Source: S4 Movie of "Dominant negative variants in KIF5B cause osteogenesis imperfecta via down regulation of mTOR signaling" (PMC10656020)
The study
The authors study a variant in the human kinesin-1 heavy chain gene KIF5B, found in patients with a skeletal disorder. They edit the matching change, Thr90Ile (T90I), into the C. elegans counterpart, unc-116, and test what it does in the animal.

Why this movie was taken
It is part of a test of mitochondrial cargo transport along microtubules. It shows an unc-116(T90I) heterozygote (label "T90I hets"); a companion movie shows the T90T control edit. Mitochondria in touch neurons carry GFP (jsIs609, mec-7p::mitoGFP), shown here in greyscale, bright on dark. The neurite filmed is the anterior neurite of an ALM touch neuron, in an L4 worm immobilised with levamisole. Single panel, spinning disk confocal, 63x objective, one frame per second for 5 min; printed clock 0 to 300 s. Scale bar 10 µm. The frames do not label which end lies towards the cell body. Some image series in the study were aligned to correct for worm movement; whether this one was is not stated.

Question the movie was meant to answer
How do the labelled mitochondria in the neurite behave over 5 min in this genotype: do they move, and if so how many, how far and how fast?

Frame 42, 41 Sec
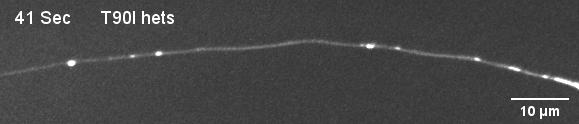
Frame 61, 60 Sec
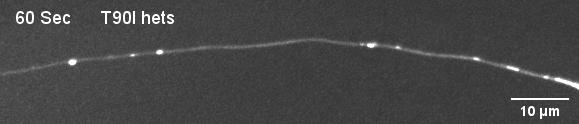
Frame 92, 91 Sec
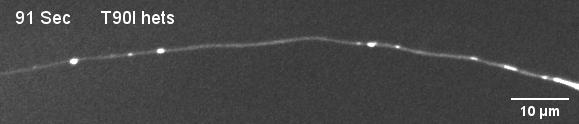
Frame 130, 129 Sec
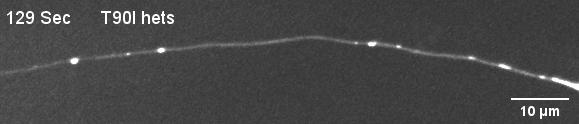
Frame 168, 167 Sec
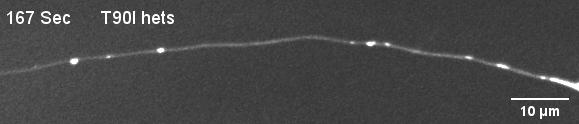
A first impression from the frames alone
A slow, directional class of movement near 0.01-0.02 µm/s, distinct from motor runs. Seen: the faint mitochondrion goes from a shoulder about 1 µm from its neighbour's centre to about 4.6 µm away by 300 s, almost monotonically. The elongated mitochondrion nearer the thick end gains about 1.6 µm outward relative to the same docked neighbour between about 41 and 129 s, then slows. The one just outside it gains about 1 µm between 205 and 300 s. All go away from the thick end, 10 times or more below the 0.3-0.6 µm/s bouts of the small distal mitochondrion, while the three main docked mitochondria keep their spacing. Known: about 0.01 µm/s is near 1 mm/day, within the range called slow axonal transport. Inference: these may be heavily tethered organelles under weak net motor pull, organelles pulled by a few impaired or mixed T90I/wild-type kinesins, or passengers on slowly moving cytoskeleton. A docked/moving classification with a speed threshold would miss this class.

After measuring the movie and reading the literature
Some "parked" mitochondria creep slowly outward
In one nerve fibre of a worm with a partly faulty kinesin motor, three of nine mitochondria, and partly a fourth, creep about 1 to 5 micrometres away from the thick (probably cell-body) end at roughly 0.01 to 0.04 micrometres per second, each on its own schedule, while neighbouring mitochondria stay put.

What caused the movement, and whether the variant makes it commoner, could not be tested: there is one neurite per genotype and no marker for motors or microtubules. What can be seen is that, between fast runs and full docking, some mitochondria creep.

I straightened the neurite and measured nine mitochondria against a docked one. Three stay docked, one jitters and one runs. Four move slowly away from the thick end. The faint one leaves its docked partner at 0.012 µm/s and ends 4.6 µm away. The outer one moves, rests for a minute, and moves another 1.0 µm after 205 s. A small one, not in the first reader's note, sits still until about 140 s and then advances at 0.041 µm/s. The elongated one shifts 2.1 µm between 41 and 129 s and then stops, keeping its length.

My recheck cut that last case down. The thick end and a faint mark beside it shift outward 0.6-1.0 µm in the same interval, so a third to a half of the elongated one's movement belongs to the neurite around it; the outer one's early phase may be affected too. The other movements stand. The faint one lies between two docked mitochondria whose spacing hardly changes, and the outer one's late advance comes when the thick end is nearly still. Between 60 and 140 s the small mitochondrion stayed within 0.07 µm while those on either side went 1.2-1.4 µm; later it moved 2.2 µm while the elongated one stood still. A cytoskeleton sliding as one block would not do this. Single sliding filaments could. Weak motor pull against tethers is my preferred inference.

The claim of a distinct class fails: speeds run without a gap from 0.01 to 0.3 µm/s, and the fast mitochondrion itself spends 50 s at 0.064 µm/s. The trajectories' MSD exponents do not help, since docked ones score alike. Slow movement also occurs in the T90T control, both ways, and by eye in the wild-type kymograph. The outward bias is four of four, but in one axon.

The paper draws these tracks in Fig 3A without marking them and reports slower, shorter movement in T90I. It counts a particle as moving above 3 µm of displacement, so two creepers drop out by distance, not by speed as the first reader supposed.

The nearest paper, on the same neurons, calls anything below 0.01 µm/s stationary and describes only growth-linked drift. Independent minute-long creep is what remains new, a modest extension. Re-tracking the paper's 19 or more worms per genotype without a displacement cut-off would test enrichment.

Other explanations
1. Drift, stretch or alignment error: real near the thick end at 41-129 s (0.6-1.0 µm) and in the first minute (D2-D3 +0.37 µm). Explains one third to one half of E's shift, perhaps part of O's early shift. It does not explain F, which lies between D2 and D3 (later drift 0.0013 µm/s), the small one after 140 s, or O after 205 s. As the whole explanation: 0.05.
2. Bulk creep of the axonal cytoskeleton: 0.012-0.02 µm/s is 44-72 µm/h, near or above the 1-50 µm/h quoted in PMC3823856. A coherent meshwork should carry D3 and the small mitochondrion; both stayed still at 60-140 s while F and O, on either side, moved. Local pull near the thick end remains open for E and O early. 0.08.
3. Passengers on single sliding filaments: fits the different schedules; untestable without a cytoskeletal mark. 0.15.
4. Shape change or fission: rejected for E (constant length); F starts as a shoulder of D3 and may have budded off, which would not explain four minutes of travel. 0.04.
5. Unresolved rapid switching of direction averaging to a low speed (argued in PMC5084152): compatible with the best explanation, not separable at 1 frame/s.

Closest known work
Nearest: PMC8260276 (opened), C. elegans touch-neuron mitochondria: under 0.01 µm/s or under 0.6 µm in 1.67 s counts as stationary; stationary ones drift gradually as the neuron elongates. Same cell type; different timescale and a growth-linked cause. Left as new: minute-long creep of 4 of 9 mitochondria, on separate schedules, in one T90I/+ neurite.
PMC10656020 (source, opened): same movie plotted, creep not described.
PMC6579510 (opened): zebrafish slow state 0.36-0.42 µm/s lasting 0.45 s; about 10-40 times faster, far shorter; partial tethering or mixed motors also suggested.
PMC5084152 (opened): under 0.05 µm/s treated as stationary; apparent slowness put down to unresolved switching.
PMC3823856 (opened): docked mitochondria advance slowly with the cytoskeleton during growth; coherent, unlike here.
PMC5997755 (opened by keyword): passage returned did not mention creep. Others seen as title and abstract only.

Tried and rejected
Thick end as a fixed reference for 41-129 s: rejected on recheck, it shifts 0.6 µm or more with E. MSD exponent as proof of directed motion: dropped, docked controls score as high. Bimodal speeds: no gap in T90I; T90T has a fast peak near 0.25 µm/s from few tracks. Shape change of E: rejected by both edges. Background cross-correlation: mixed; window 362-382 shifted -0.34 then +0.69 µm and 245-300 shifted -0.52 µm, the latter overlapping O; the -60 to -40 window caught the distal mover. First automatic tracks of the mark near x=110 and of I jumped to neighbours and were discarded. S3 faint track near -31 µm crosses and merges with others, so its 1.8 µm inward shift is not counted. S3 docked one at -5 µm itself drifts 0.24 µm over 90-269 s, which limits how small an S3 creep can be trusted. S3 brightness step near 101 s does not affect positions.

